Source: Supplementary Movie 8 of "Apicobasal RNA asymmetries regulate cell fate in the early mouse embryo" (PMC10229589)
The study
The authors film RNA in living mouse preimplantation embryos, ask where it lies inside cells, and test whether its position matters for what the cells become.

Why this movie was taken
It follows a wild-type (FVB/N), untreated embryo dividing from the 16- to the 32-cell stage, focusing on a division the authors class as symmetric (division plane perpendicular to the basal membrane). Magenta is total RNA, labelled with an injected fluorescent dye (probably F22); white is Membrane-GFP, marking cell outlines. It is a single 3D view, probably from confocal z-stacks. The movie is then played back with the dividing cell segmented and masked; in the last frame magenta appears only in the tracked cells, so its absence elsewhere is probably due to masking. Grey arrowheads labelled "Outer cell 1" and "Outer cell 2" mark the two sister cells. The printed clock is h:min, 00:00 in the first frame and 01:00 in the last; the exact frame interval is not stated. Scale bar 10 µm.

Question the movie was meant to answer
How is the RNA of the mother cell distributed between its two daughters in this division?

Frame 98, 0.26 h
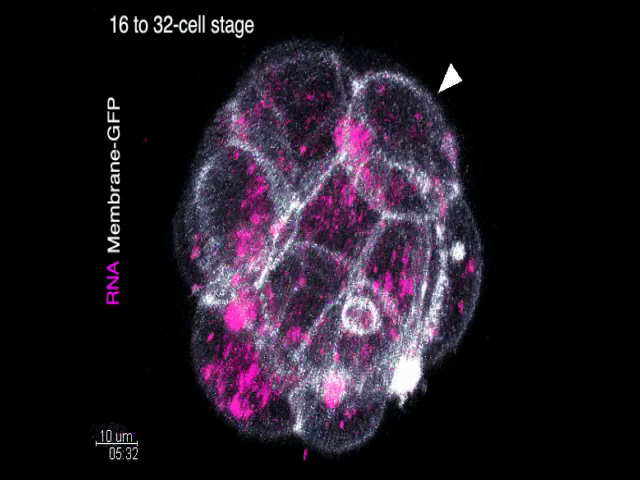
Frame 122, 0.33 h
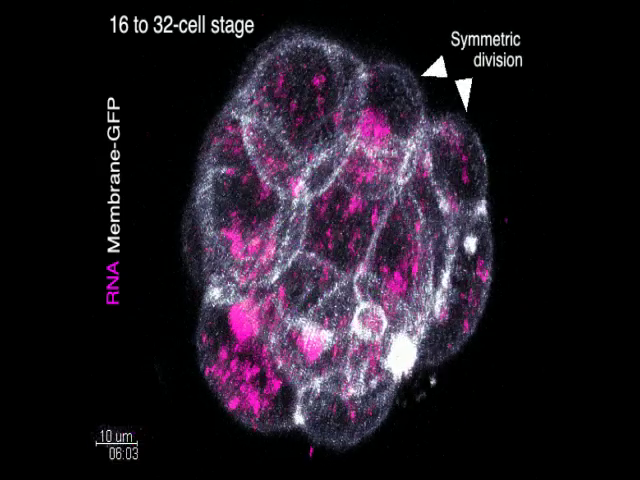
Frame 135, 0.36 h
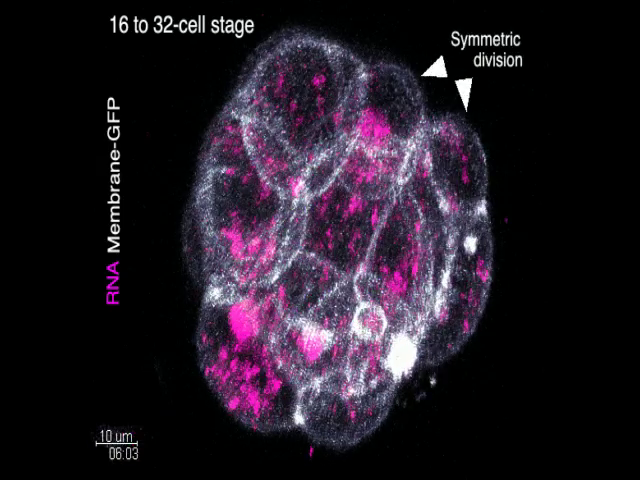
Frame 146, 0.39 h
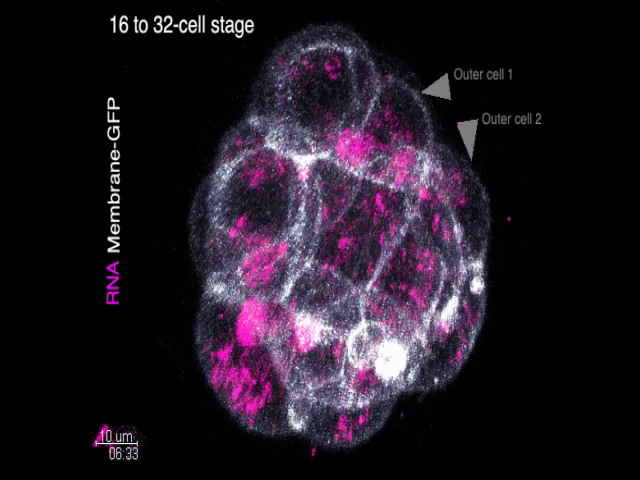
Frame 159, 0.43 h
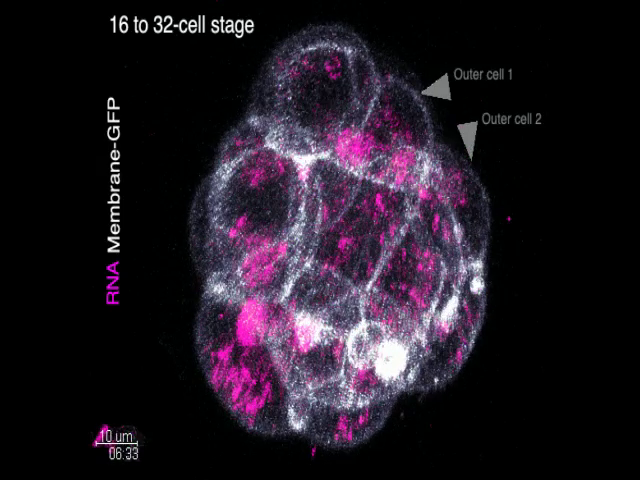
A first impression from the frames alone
Possible uptake of the bright body into the embryo. The bright body sits at or near the margin until about 05:32-06:03. It then lies beside the Membrane-GFP ring at 06:33 and well within the projected embryo from 08:04, with a hollow-looking centre at 08:34-09:04. It shifts roughly 25-30 µm in projection, while the nearby ring moves little or in the opposite direction, so a uniform in-plane shift of the embryo does not explain it. Other work shows that early embryonic cells, including surface epithelial cells of mouse embryos, can engulf dying cells or debris. Inference: a polar body or fragment may be squeezed between blastomeres or engulfed. The main alternative is that it slides over the surface facing the viewer, or that the embryo partly rolls, since this is a single projected view.

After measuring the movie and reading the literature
Bright surface body shifts; uptake not shown
One bright speck that seems to move from the edge to the inside of one mouse embryo was still at or near the surface at the last moment its depth could be estimated, so the flat projected picture does not show that it was swallowed.

Whether this body was ever taken up cannot be tested after 06:33, when most of its apparent entry occurs: there are no sections, depth or uptake markers. What can be tested, 3 of 10 time points for one body in one embryo, does not support uptake.

A dense Membrane-GFP-bright body, perhaps a polar body or fragment, sits at the lower-right edge of the embryo and from about 06:33 appears inside its outline. The move in projection is real: its centre is 5-8 um from the outline at 05:32-06:33 and roughly 13-24 um later. Net travel is about 17 um rather than 25-30, because the movie looks horizontally squeezed compared with the nearly round embryo in Fig. 7a.

A projection cannot tell inside from on top. The masked playback shows 05:32, 06:03 and 06:33 from a slightly rotated camera, and the views match closely (correlation 0.85-0.86), giving parallax. The body's relative depth is 1.37, 2.42 and 3.20 against 2.06, 2.33 and 3.00 for a spherical surface. At 06:03 and 06:33 it is more extreme in depth than 96-97% of patches at its radius; at 05:32 only 65%. The ring that seems adjacent lies about 30 um away in depth. So in 2 of 3 measurable times the body is at or near the surface, although by 06:33 it already looks 8 um inside.

The calibration is rough. One estimate exceeds the embryo radius (42 against 38 um), and a different choice of zero depth puts the body 3-6 um under the sphere. Front and back are indistinguishable, and a position just beneath the surface is possible. Rigid registration neither removed the body's motion nor showed it to be unusual.

Later movement over the surface is inferred, because a neighbouring surface patch jumps with the body at 08:04. A partial dark gap, clearest then (15 of 24 directions, 9 with a rim) and still present in about half of directions afterwards, is the only hint of enclosure; the body is at its border at 08:34. The hollow centre depends on display clipping.

None of four other movies shows a marginal body entering; in one a bright dot shifts towards the edge. Fig. 7a shows the body unlabelled, and keyword searches of the text found no discussion; supplementary figure pages were not viewed. Engulfment of dying cells in mouse blastocysts is known. The impression of entry is best read as a projection effect, with shallow or later uptake unexcluded.

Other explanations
1. Roll of the whole embryo as the complete cause (about 10%). For: surface features move together at 07:33-08:04. Against: rigid 3D fits leave 3.8, 3.4 and 2.0 um for the body; for 05:32-06:03 the fit is no better than plain translation (median 2.52 against 2.46 um). But ordinary patches leave medians of 2.1-2.5 um and 90th percentiles of 6.5-7.6 um, so the test is weak and the body is no outlier.

2. Engulfment by an outer cell, mainly after 07:33 (about 10%). For: partial dark gap and rim, clearest at 08:04 and present in about half of directions afterwards; near-surface uptake is below the depth resolution. Against: incomplete rim; the body is at the border of the dark area at 08:34. No marker and no depth then.

3. Squeezed deep between blastomeres by 06:33 (about 3%). Against: at 06:33 it is at an extreme of depth. Deep entry after 06:33 is untested.

4. A junction or midbody rather than a separate body (about 2%): it stays compact from 05:32 to 10:05.

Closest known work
Nearest, PMC8085119 (opened): in mouse blastocysts more than 20% of apoptotic cells had been engulfed by neighbours, and dead cells also persist in the perivitelline space. Same: species, and clearance or persistence of dead material. Different: blastocyst, fixed assays with membrane, lysosome and RAC1 markers.

PMC13522565 (opened): E-cadherin-dependent clearance of apoptotic cells by surface epithelium, mainly zebrafish, also mouse trophectoderm; cites Hoijman et al. 2021 (not opened). Different: targets inside the embryo, uptake shown directly.

PMC9337984 (opened): second polar body may survive about 3 days in mouse; does not describe this motion.

Left as new: nothing established. Apical uptake of a surface body at the 16- to 32-cell stage would be the new part, and it is not shown.

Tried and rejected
Brightest-blob tracking failed at 08:04 and was replaced by re-centred positions. The first parallax map left in-plane rotation uncorrected and used unequal pixel scales; corrected in a check. Rigid 3D registration was too imprecise to decide whether roll removes the motion. Automatic tracking of Movie 1's dot jumped to other structures after about frame 100, so only frames 40-100 and the images in a check are used. Parallax cannot be used after 06:33 because the playback ends there.

